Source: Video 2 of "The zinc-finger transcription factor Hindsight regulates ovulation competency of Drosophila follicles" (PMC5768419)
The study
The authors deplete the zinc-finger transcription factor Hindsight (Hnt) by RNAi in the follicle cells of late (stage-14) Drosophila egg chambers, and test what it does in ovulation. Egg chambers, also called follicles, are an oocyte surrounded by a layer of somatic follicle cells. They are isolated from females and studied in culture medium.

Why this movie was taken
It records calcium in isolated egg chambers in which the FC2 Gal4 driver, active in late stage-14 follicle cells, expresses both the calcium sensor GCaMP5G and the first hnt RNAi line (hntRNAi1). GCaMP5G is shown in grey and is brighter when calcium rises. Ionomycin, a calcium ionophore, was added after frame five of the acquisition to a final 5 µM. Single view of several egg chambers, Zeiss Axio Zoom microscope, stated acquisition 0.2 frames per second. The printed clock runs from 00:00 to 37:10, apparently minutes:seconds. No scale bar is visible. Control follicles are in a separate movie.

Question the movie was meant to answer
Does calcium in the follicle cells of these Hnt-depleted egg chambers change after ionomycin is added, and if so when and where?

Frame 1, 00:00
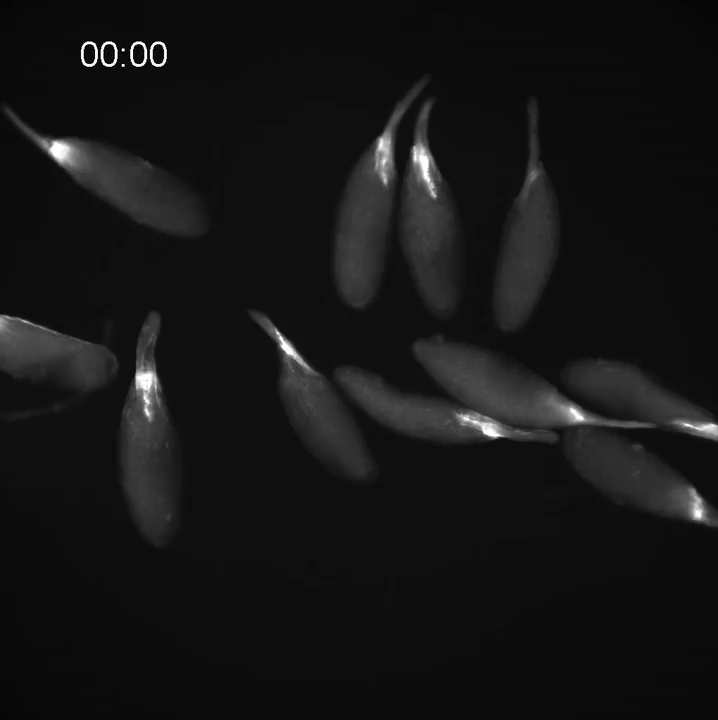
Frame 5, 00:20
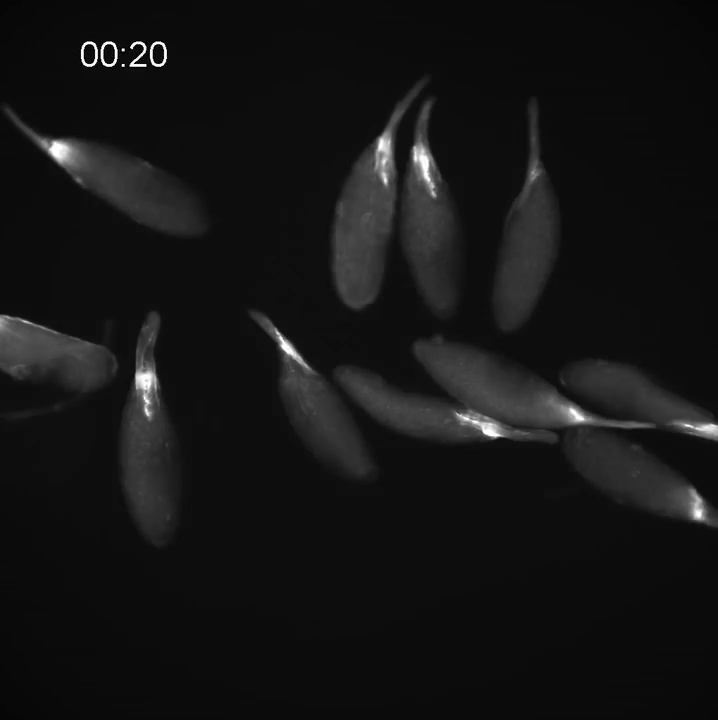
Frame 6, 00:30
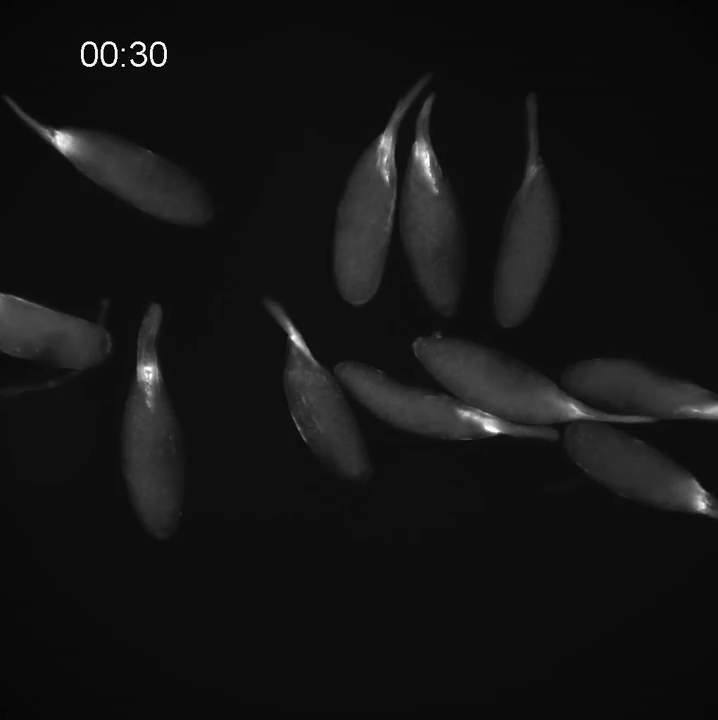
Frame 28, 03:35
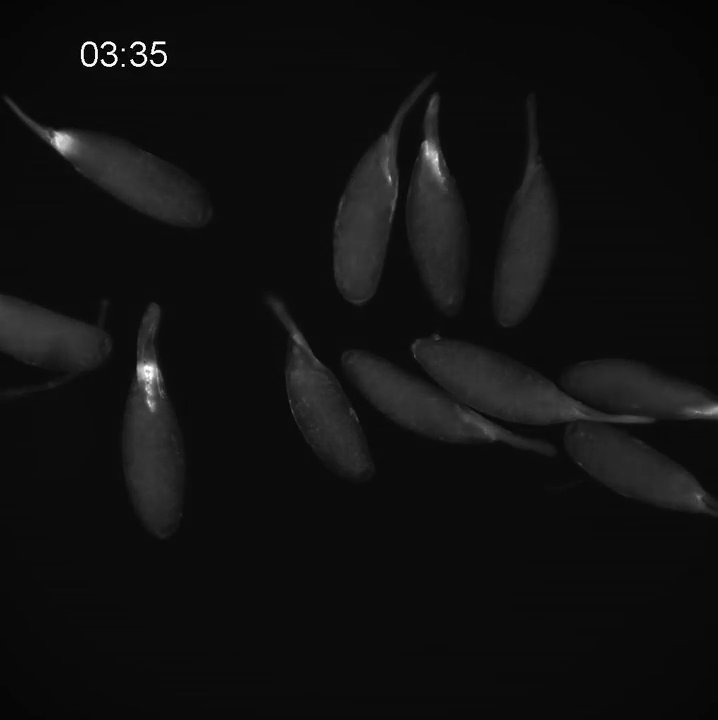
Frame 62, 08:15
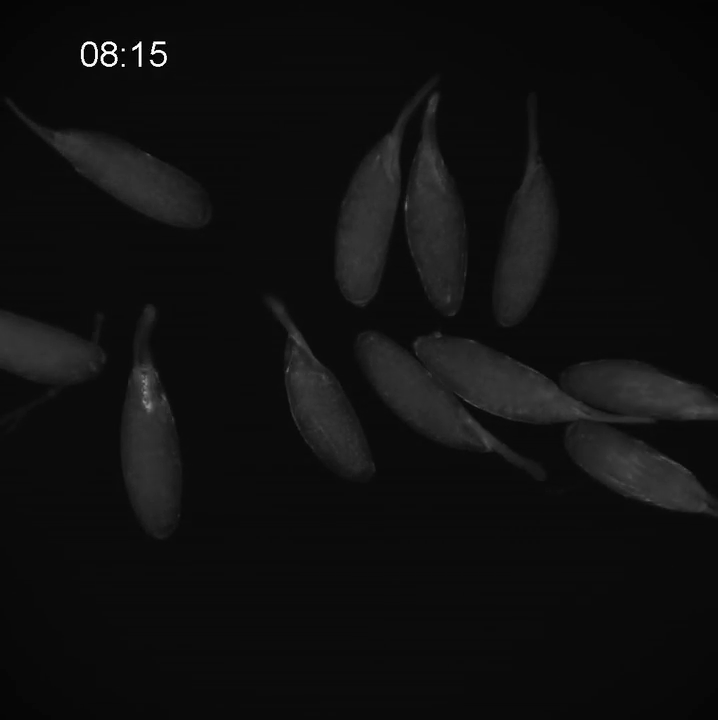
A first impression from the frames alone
Anterior cells lose a strong initial signal, then regain it in the broad response. Seen: most follicles begin with bright anterior GCaMP5G. It fades at different times, then returns in several of them between about 09:25 and 12:35. Established: GCaMP brightness depends on both calcium and sensor amount. Inference: the return shows usable sensor remained, so the fade probably reflects falling calcium. Anterior cells may be loaded during dissection, for example where the follicle was pulled from its neighbours, and then clear it. A resting anterior calcium state that collapses in culture is also possible. The background predicts neither.

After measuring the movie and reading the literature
Front-end egg-chamber cells dim, then brighten again
In 6 of 7 closely tracked fly egg chambers lacking the Hindsight protein, a bright patch of calcium-sensor light around the base of the eggshell filaments faded over minutes and then came back, so the sensor was not lost and a fall in calcium is likely, though why it falls was not tested.

No untreated or vehicle-only movie exists and there is no second colour, so the cause of the fade cannot be tested here. What can be seen is clear. Most follicles in this Hnt-depleted movie start with a bright calcium-sensor patch around the bases of the dorsal appendages. In 6 of 7 follicles tracked with a registered mask, the patch lost 72-82% of its signal and regained 80-116% of its starting level in the same place. The seventh could not be aligned. Three more behaved alike in rougher boxes, and the dimmest gave an unclear result. Part of the dimming is an abrupt step when drug is added; after that step the six still lose 62-79%.

The return rules out irreversible bleaching or sensor loss as the main cause, and outlines stay visible while the patch is dark. A fall in calcium is therefore likely, but pH is untested.

The anterior position has an ordinary explanation. Figure 2G of the paper shows FC2 coming on first in anterior cells, so young follicles probably carry most sensor there. The patch may show where calcium can be seen rather than where it is specially high.

The other movies narrow the claim. Using a fall to 65% or less, 15 of 22 anterior boxes fade in the three other Hnt-depleted movies, against 4 of 19 in the two controls. That speaks against a general property of mature follicles. It does not prove a role for Hnt: six of ten boxes in control Video 1 are saturated, control Video 4 starts dim, and each condition has one movie. Still, the four Video 1 boxes that started below 240 fell only to 63-89%.

Evidence on the trigger conflicts. Signals rise before drug in two Video 3 boxes and fall in one Video 5 box, but in the main movie they were nearly flat for the 20 seconds before addition. An effect of the added solution remains open, and dissection as the trigger is a guess.

The paper's calcium figure shows the bright patches at time zero and early dips in the depleted body traces, without a faded frame or anterior trace; its measurements use the main body only. Its F0 may therefore be taken from a falling baseline, though the weak responder's body also declines, so part of that is not calcium (inference).

Calcium waves without drug are known in other cultured follicle cells, and a delayed octopamine rise in mature ones. What is left as new is a modest description: the staggered anterior fade and return. An untreated and a vehicle movie of both genotypes, with a red reference, would settle its cause.

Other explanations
1. Photobleaching, 0.05 as main cause. For: body of weak responder D drifts 38->28. Against: 80-116% recovery in 6 of 7 masks; staggered fades.
2. Focus or rolling, 0.07 as main cause. For: step at frames 5-6; D outline sharpness 8.3->4.6 by frame 60 and 16.9 by frame 120, although its own signal changes too. Against: outlines and appendages visible at frame 60 and the same patches refill; 62-79% is lost after the step.
3. pH acting on the sensor, 0.1. Untested.
4. Added solution lowers calcium first (vehicle, dilution, cooling), 0.3; compatible with a calcium fall. For: flat before addition; fall time related to x (rho -0.78, p 0.013, n 9; y: rho -0.65, p 0.058; two post-hoc tests, uncorrected). Against: a pre-drug fall in Video 5; G's time changes with method.
5. Hnt depletion promotes the fade, 0.25; compatible with a calcium fall. For: 15 of 22 RNAi against 4 of 19 control boxes, and the unsaturated Video 1 boxes fall only to 63-89%. Against: control saturation and dimness; one bright control box in Video 4 falls to 42%; one session per condition, so batch and genotype cannot be separated.

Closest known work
Nearest: PMC5768419 (source, opened): same movie, start and peak frames shown, body-only trace with an early dip. Left as new: the anterior fade, its staggered timing and its return in the same patch.
PMC5256874 (Sahu 2017, passages read): drug-free GCaMP6 waves between outer follicle cells, dependent on Inx2. Same tissue and spontaneous activity; not these late follicles, and spreading transients rather than a minutes-long fade.
PMC4608792 (Deady and Sun 2015, passages read): R47A04>GCaMP5G rises after octopamine, maximum about 6:30. Same sensor and delayed rise; no initial anterior signal in passages read; S7 Fig image not viewed.
PMC8285897 (passages read): plate-reader GCaMP6f octopamine response after 30 min incubation; no spatial data.
PMC6065002 (passages read): no GCaMP passage returned.
PMC10917510 (passages read): baseline calcium transients in sperm-storage muscle; different tissue.
PMC4980486, PMC5317010: search openings only, not opened; wing-disc calcium waves in culture or under mechanical stress.

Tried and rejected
Fixed p90 boxes failed for moving follicles (C after frame 93, B after 174, J), hence the registered masks, which failed for G and were not made for D, H and J. Pattern correlation could not separate faded from recovered frames (e.g. C 0.90 faded, 0.87 recovered; G 0.81, 0.74), so it gives no support to same-place recovery; that rests on mask values and overlays. D's sharpness is confounded by its signal. Video 1 saturation hides fades. Brightest-pixel boxes can include body cells during the rise. My first count for Video 5 (5 of 8) was wrong; it is 6 of 8. Fade order along x is only a lead.

